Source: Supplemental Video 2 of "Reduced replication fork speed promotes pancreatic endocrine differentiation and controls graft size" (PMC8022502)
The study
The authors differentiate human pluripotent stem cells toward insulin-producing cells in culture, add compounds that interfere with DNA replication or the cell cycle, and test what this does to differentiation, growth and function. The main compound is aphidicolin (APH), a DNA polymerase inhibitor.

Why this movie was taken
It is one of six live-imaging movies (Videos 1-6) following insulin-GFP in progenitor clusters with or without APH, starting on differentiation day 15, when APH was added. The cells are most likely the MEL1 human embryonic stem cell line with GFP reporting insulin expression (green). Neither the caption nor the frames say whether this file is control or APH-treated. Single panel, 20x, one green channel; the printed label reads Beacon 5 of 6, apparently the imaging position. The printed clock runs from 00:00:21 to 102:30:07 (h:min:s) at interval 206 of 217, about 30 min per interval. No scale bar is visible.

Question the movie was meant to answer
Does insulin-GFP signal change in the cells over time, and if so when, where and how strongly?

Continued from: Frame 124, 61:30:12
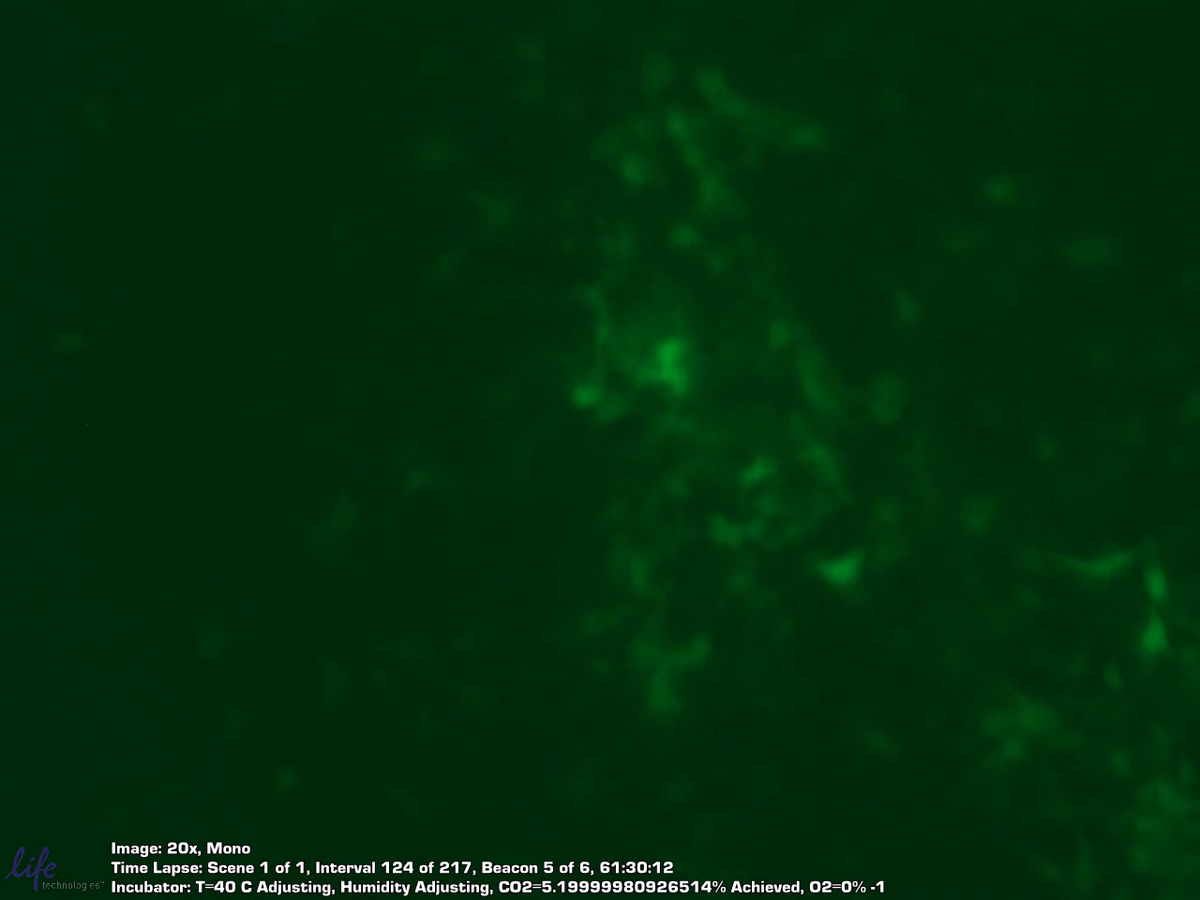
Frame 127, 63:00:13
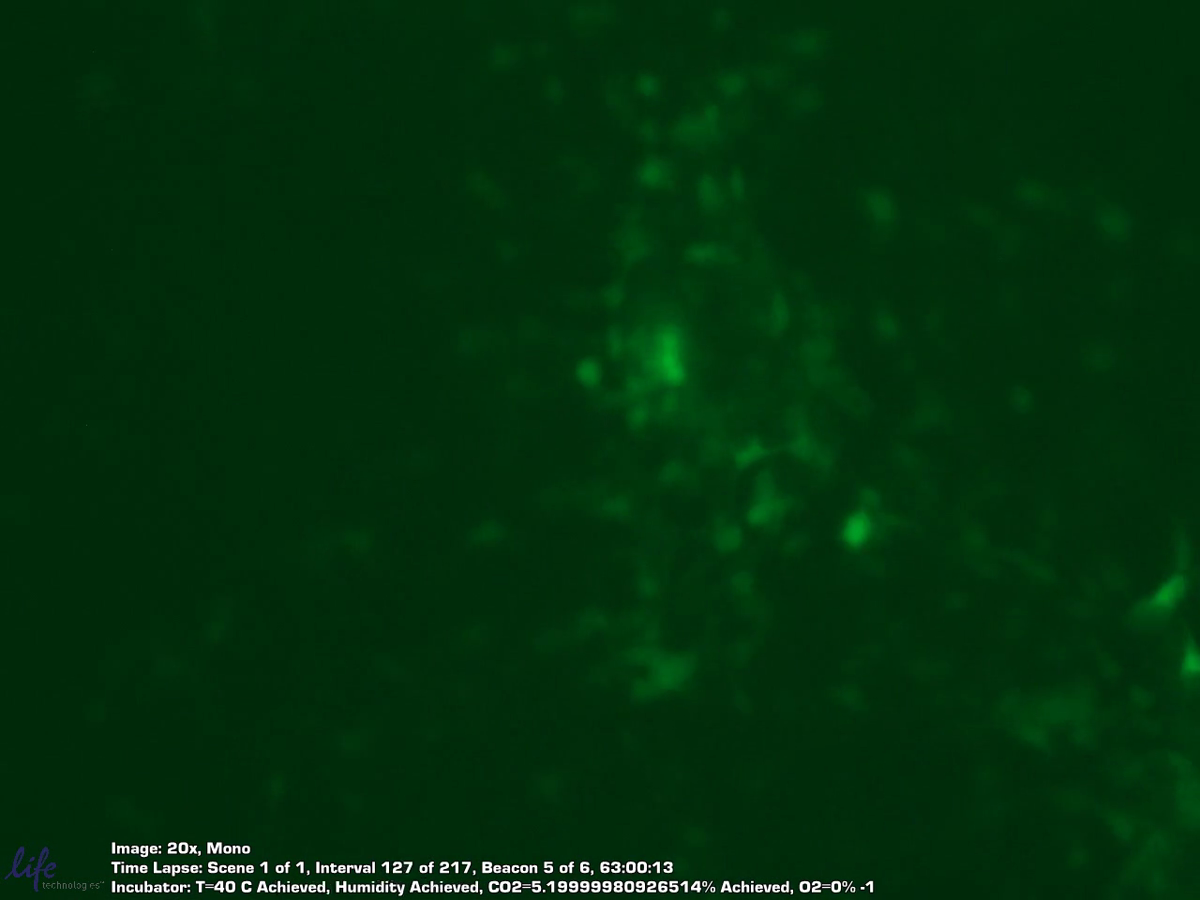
The insulin-expressing cells keep moving by stretching and contracting, with no clear recruitment. The wedge-shaped cell in the band extends obliquely at 62 hours, then gathers into a compact body about one cell length farther along by 62.5 and is nearly round at 63. Its earlier hold has therefore given way to net travel, probably as rear adhesions release and actomyosin pulls the body forward. Its brighter glow fits GFP packed into a more compact shape, or better focus, more readily than a sudden rise in insulin expression.

At the far end, the approaching elongated cell meets the upper of two neighbouring cells at 62 hours. By 62.5 they appear as one tailed body, so they may overlap or adhere; fusion cannot be inferred. This body and the cell below shift outward, separately.

The flank cell rounds again beside its elongated neighbour. Upper-band streaks also become rounder patches, through reshaping or a focus shift.

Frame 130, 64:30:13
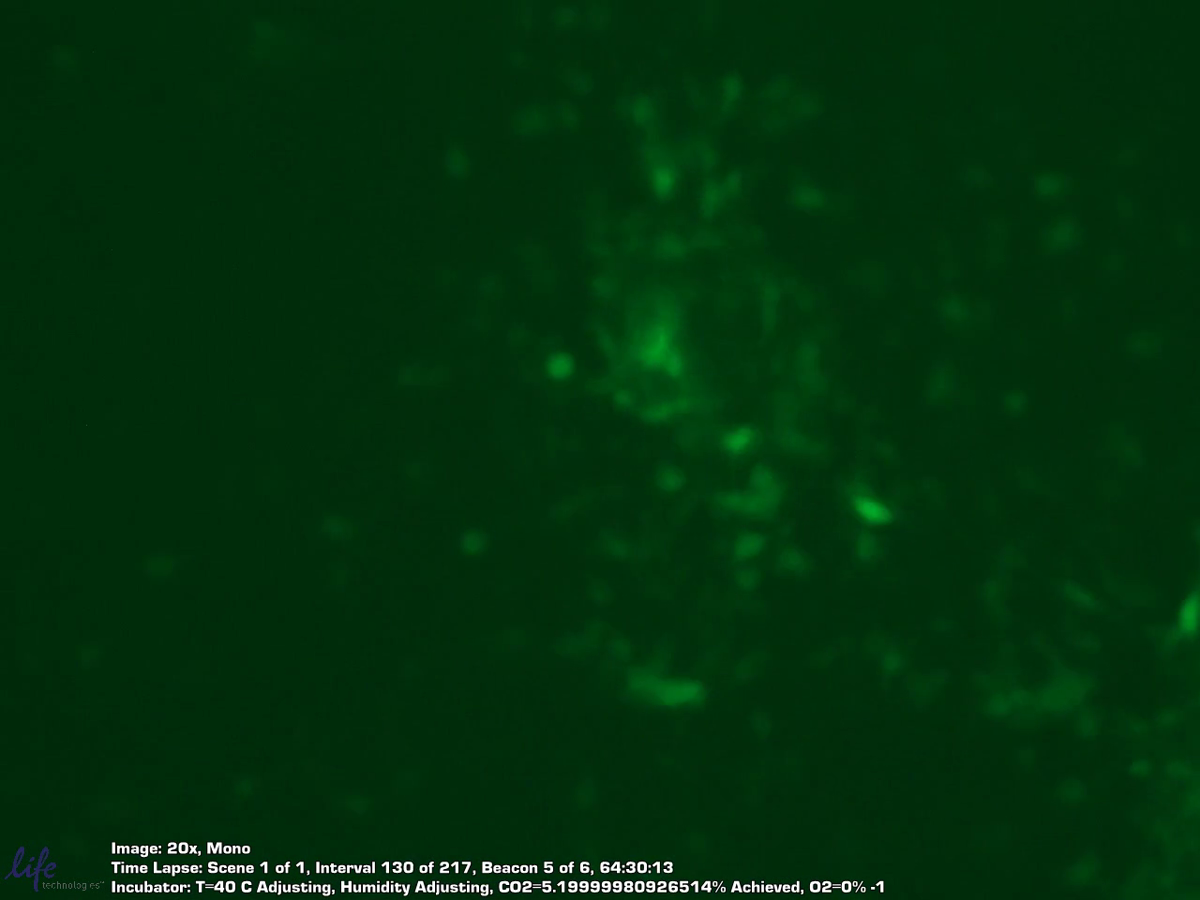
Many insulin-expressing cells shorten and round up together over these 90 minutes, while some keep exchanging contacts. Nearly half of the detectable cells are now close to round, against about a third until 61.5 hours. The same change begins at about this time in the other positions filmed alongside, so it is probably a response of the whole culture, not a focus shift in one field.

The flank cell stays round as it separates from its bright neighbour, travelling about one cell width outward, mostly between 63.5 and 64 hours. Unlike its earlier stretching cycles, this movement shows no visible leading extension. It may be loosely held and carried by neighbours, or crawling in a rounded, weakly adherent form, so it need not keep the firm grip I suggested at 59 hours.

The bright cell in the band does the opposite. It lengthens at 63.5 hours, becomes wedge-shaped at 64, and by 64.5 is a spindle on a new axis with little net travel. A dim patch trails below it, either a retracting rear or another cell. At the far end, the tailed body creeps outward and the cell below it leaves view.

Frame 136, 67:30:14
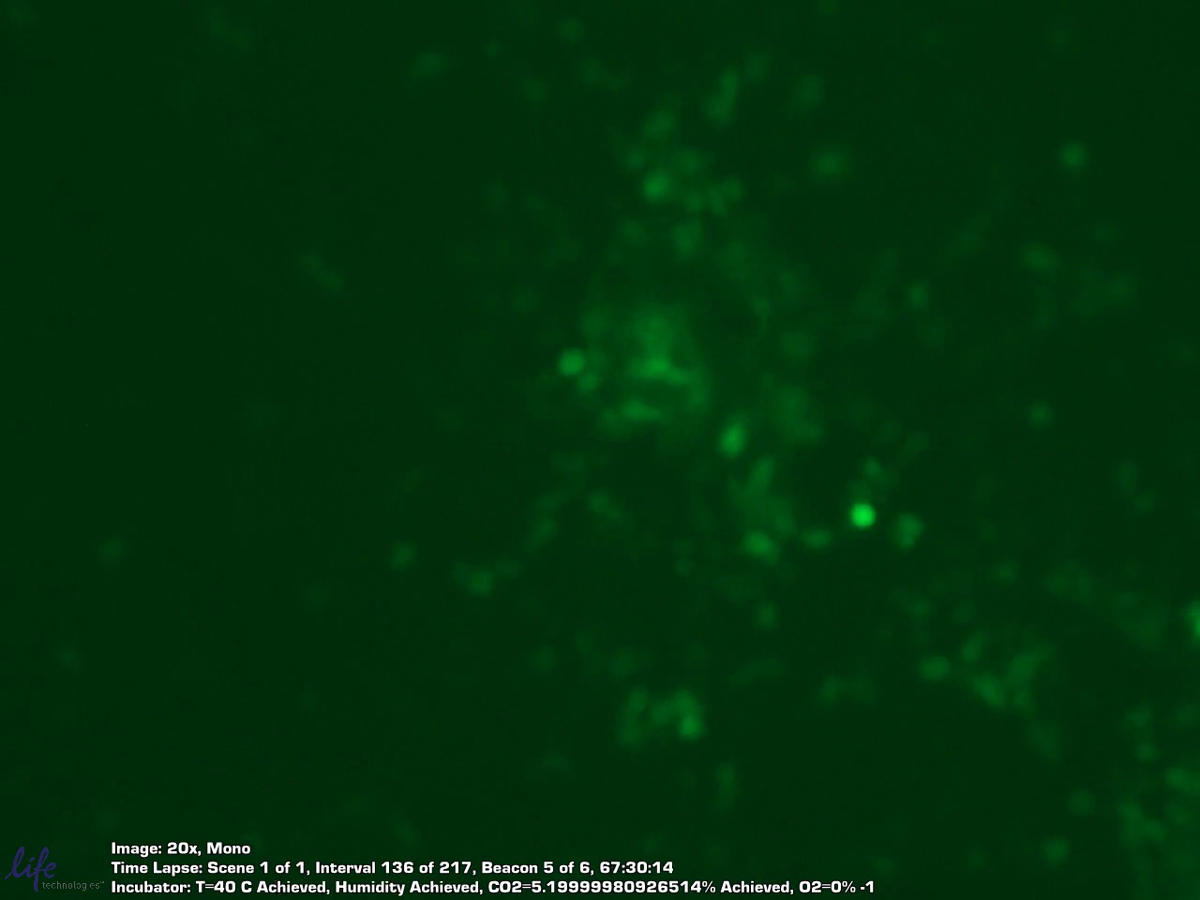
The insulin-expressing population goes on rounding up and lies more scattered: about half of the visible cells are now close to round, and more small, dim ones lie outside the band on both sides. Loosened cells moving outward would explain this as well as new recruitment would.

The brightest cell in the band follows the same course, pulling in its extensions to become a small sphere. It alternates between spindle and wedge from 64.5 to 66.5 hours, is elongated with a thin process at 67, and is smooth and round by 67.5. Rounding this fast suggests loss of adhesion and cortical actomyosin tension; its stronger glow fits GFP packed into a thicker body better than new insulin expression. It also rounded near 63 hours and spread again, so another retraction is possible, as are detachment, early death or mitosis. The dimmer body now beside it cannot be called a daughter, because no division is visible.

The flank cell moves slightly farther out by 65 hours, then reverses toward its bright neighbour, so its separation was temporary. Below the band, one elongated patch breaks into several compact bodies from about 66 hours, probably adjoining cells shortening or coming apart rather than dividing.

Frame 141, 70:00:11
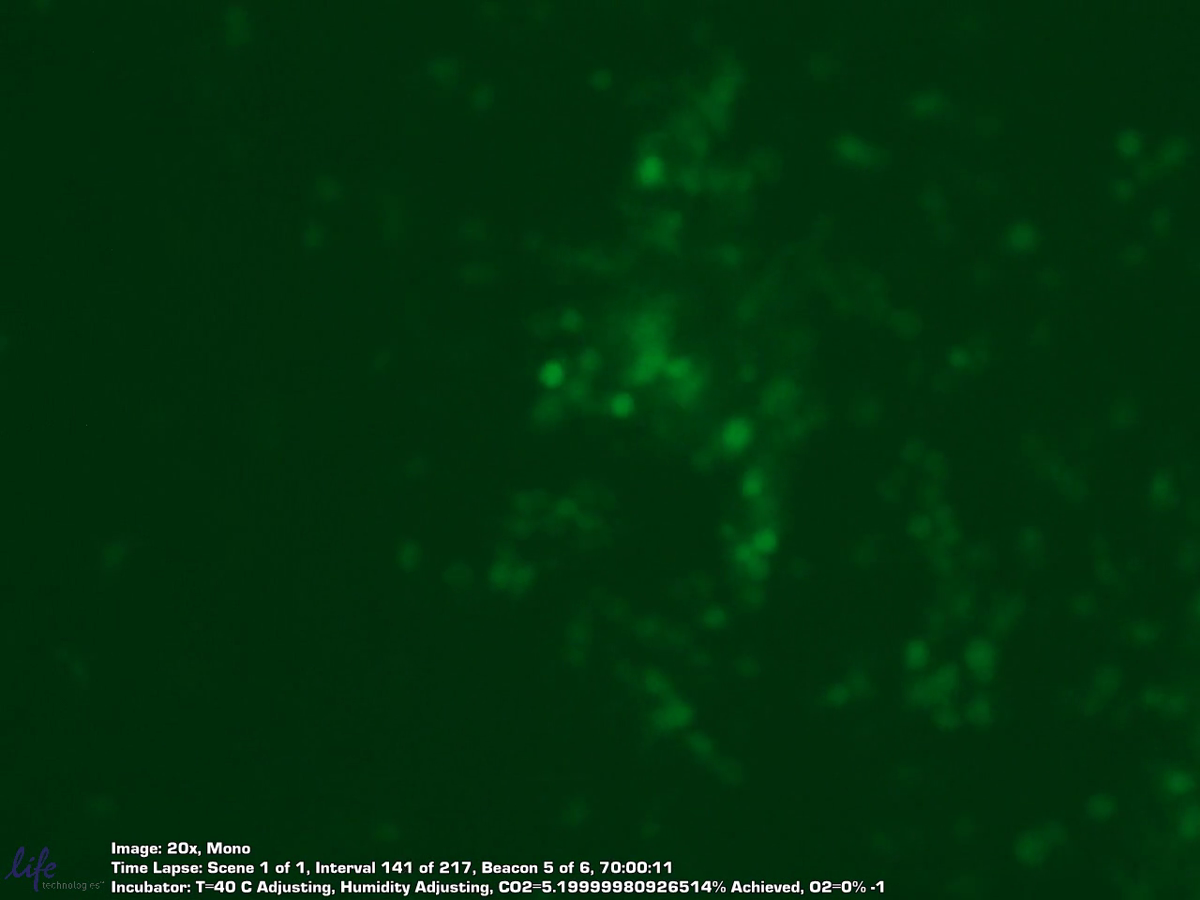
The brightest round cell in the band leaves the insulin-expressing population. It stays spherical and shifts slightly until 68.5 hours, then is gone at 69 with no spread-out successor, so re-spreading did not follow. The dimmer body beside it breaks into faint pieces and small bright specks at 68 to 68.5 hours, and these vanish too. Death is plausible: rounding, then membrane rupture would release GFP within minutes. Detachment is equally possible, especially as neighbouring material is lost together. A focus change fits poorly, since nearby cells remain visible. Losing one cell says nothing about aphidicolin.

A small cell next to the gap moves the other way, travelling about two cell widths inward and touching the band by 70 hours, where several compact cells now form a column. It probably crawls by adhesion-guided migration. Below, the clumped cells spread into a diagonal row, again without clear new recruitment into the insulin program.

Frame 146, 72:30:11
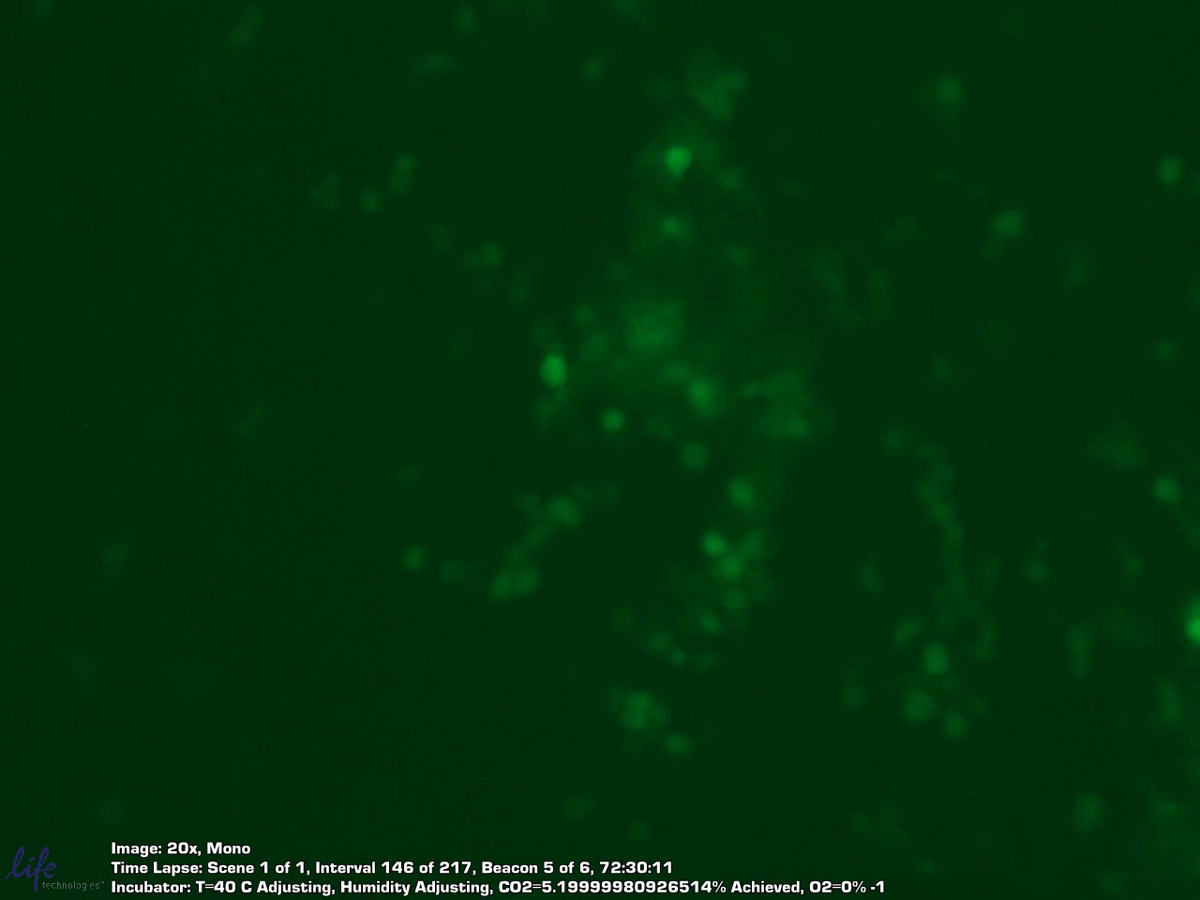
The insulin-expressing population begins to shrink while the remaining cells rearrange into cords and clumps. About 150 visible bodies at 70 hours fall to roughly 125, and total insulin-GFP drops by nearly a fifth, too fast for ordinary GFP turnover alone, so cells are probably dying, detaching or leaving focus.

Below the band, the diagonal row shortens by 71 hours and gathers into a compact clump by 72.5, so its earlier spreading was temporary. On the open side, separate patches align into a near-continuous cord, while the opposite flank forms a curved chain. Developing islets elsewhere aggregate through cell-cell adhesion and matrix signals [PMC10482429], which may act here, though unlabelled tissue could also shape these lines.

The top cell of the column dims by 71 hours and is gone by 71.5, while a dimmer cell beside it stays. Death, detachment or movement out of focus could explain this; no fragments are visible. Lower cells in the column shift from stacked to side by side. The bright cell facing the open side moves up, returns, and becomes oval without dividing.

The central haze fades from 72 hours, through focus or dispersal. A bright cell appearing at the field's edge probably migrated in.

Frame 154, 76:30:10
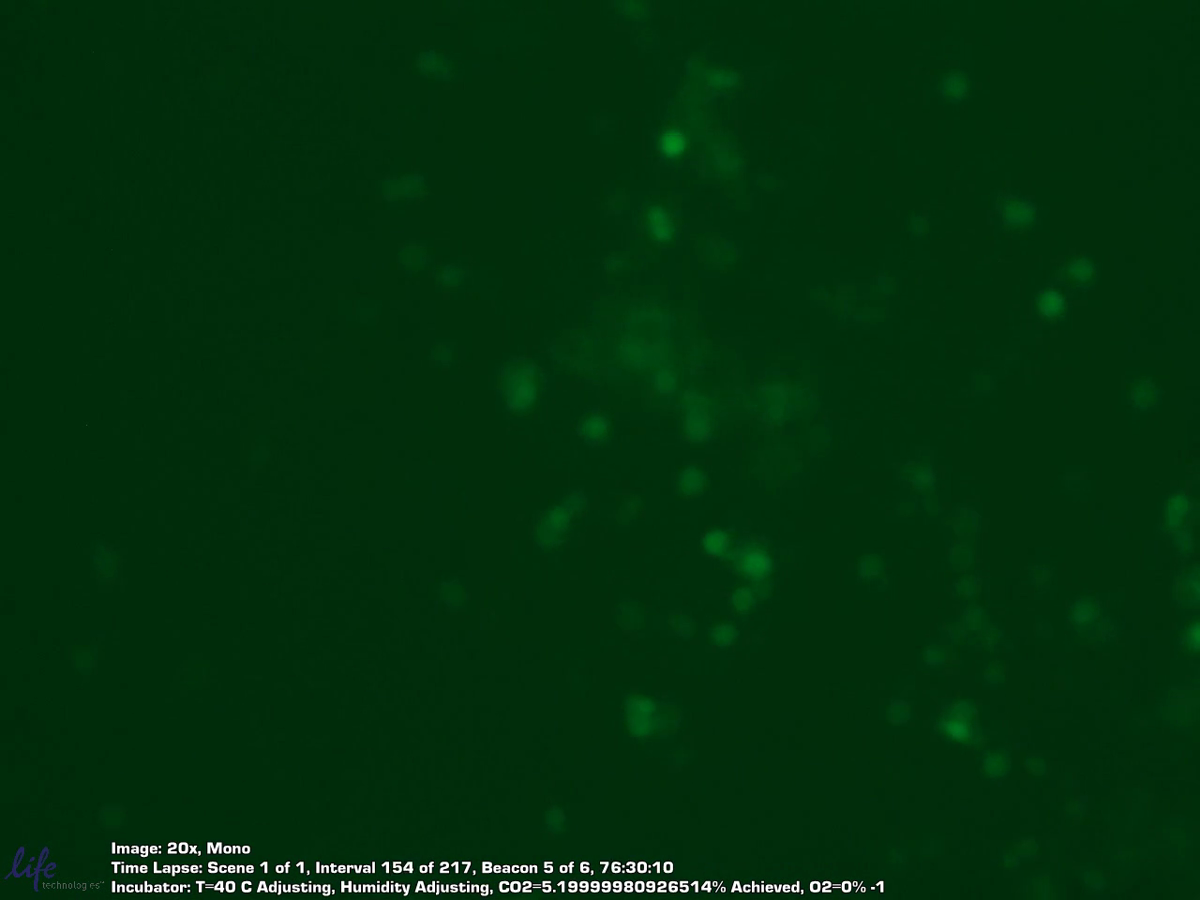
The insulin-expressing population is now shrinking fast. Visible bodies fall from about 125 to about 70 in four hours and total insulin-GFP by about 40 percent, while survivors round up further, to about two thirds near-round. Rounding followed by disappearance fits progressive detachment or death; some cells also blur, so focus contributes.

The cord on the open side breaks apart from about 73.5 hours, and the opposite curved chain thins into dim dots. Their alignment was therefore temporary. Four column cells instead remain linked in a short arc, with two neighbours drawing together by 75 hours.

A bright cell just above that column disappears between 74 and 74.5 hours, while its neighbours stay visible. It leaves a faint, broad haze nearby, so lifting out of focus or detaching fits better than rupture, though death remains possible.

Beyond the curved chain, two cells sweep inward together by three to four cell widths between 73 and 73.5 hours, then drift partly back at similar spacing, while a nearby cell barely moves. This is several times faster than any crawling seen earlier, so they were probably carried, either loosely attached or with shared unlabelled tissue. The central haze persists, so its earlier fading was not a lasting loss.

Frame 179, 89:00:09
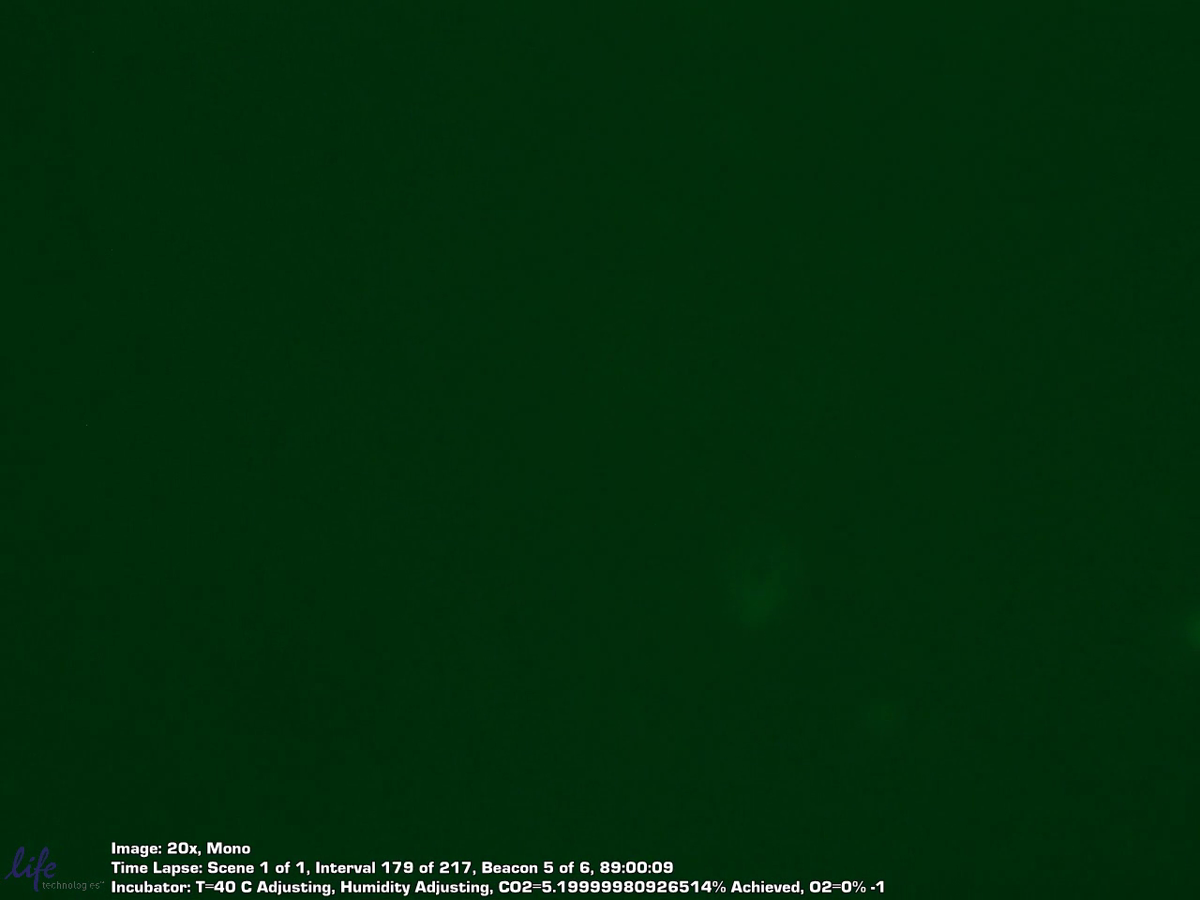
The insulin-expressing population disappears cell by cell, continuing the loss that began at about 70 hours. Half of the peak insulin-GFP is gone near the start of this interval and about nine tenths by 83 hours; a handful of compact cells remain at 83 to 85, most of these vanish by 87, and only faint remnants persist at 89. Some cells vanish while neighbours stay sharp, which argues against lamp failure or a simple focus shift. The dim rings replacing the central haze, the bright flank cell and the column's lower end suggest that some material did move out of focus.

The column survivors become compact and barely move from 80.5 to 85 hours, unlike the earlier crawling. Switching off insulin would probably dim cells more slowly, because many fluorescent proteins last more than a day [PMC13081926]. Progressive death with GFP leakage therefore seems likeliest, though detachment or acid quenching is possible.

All six positions filmed together lose their insulin-GFP, some of them several hours later than this one. A culture-wide stress, such as heat, drying, exhausted medium or phototoxicity, is therefore likelier than anything particular to these cells, and aphidicolin alone could explain it only if every position received it.

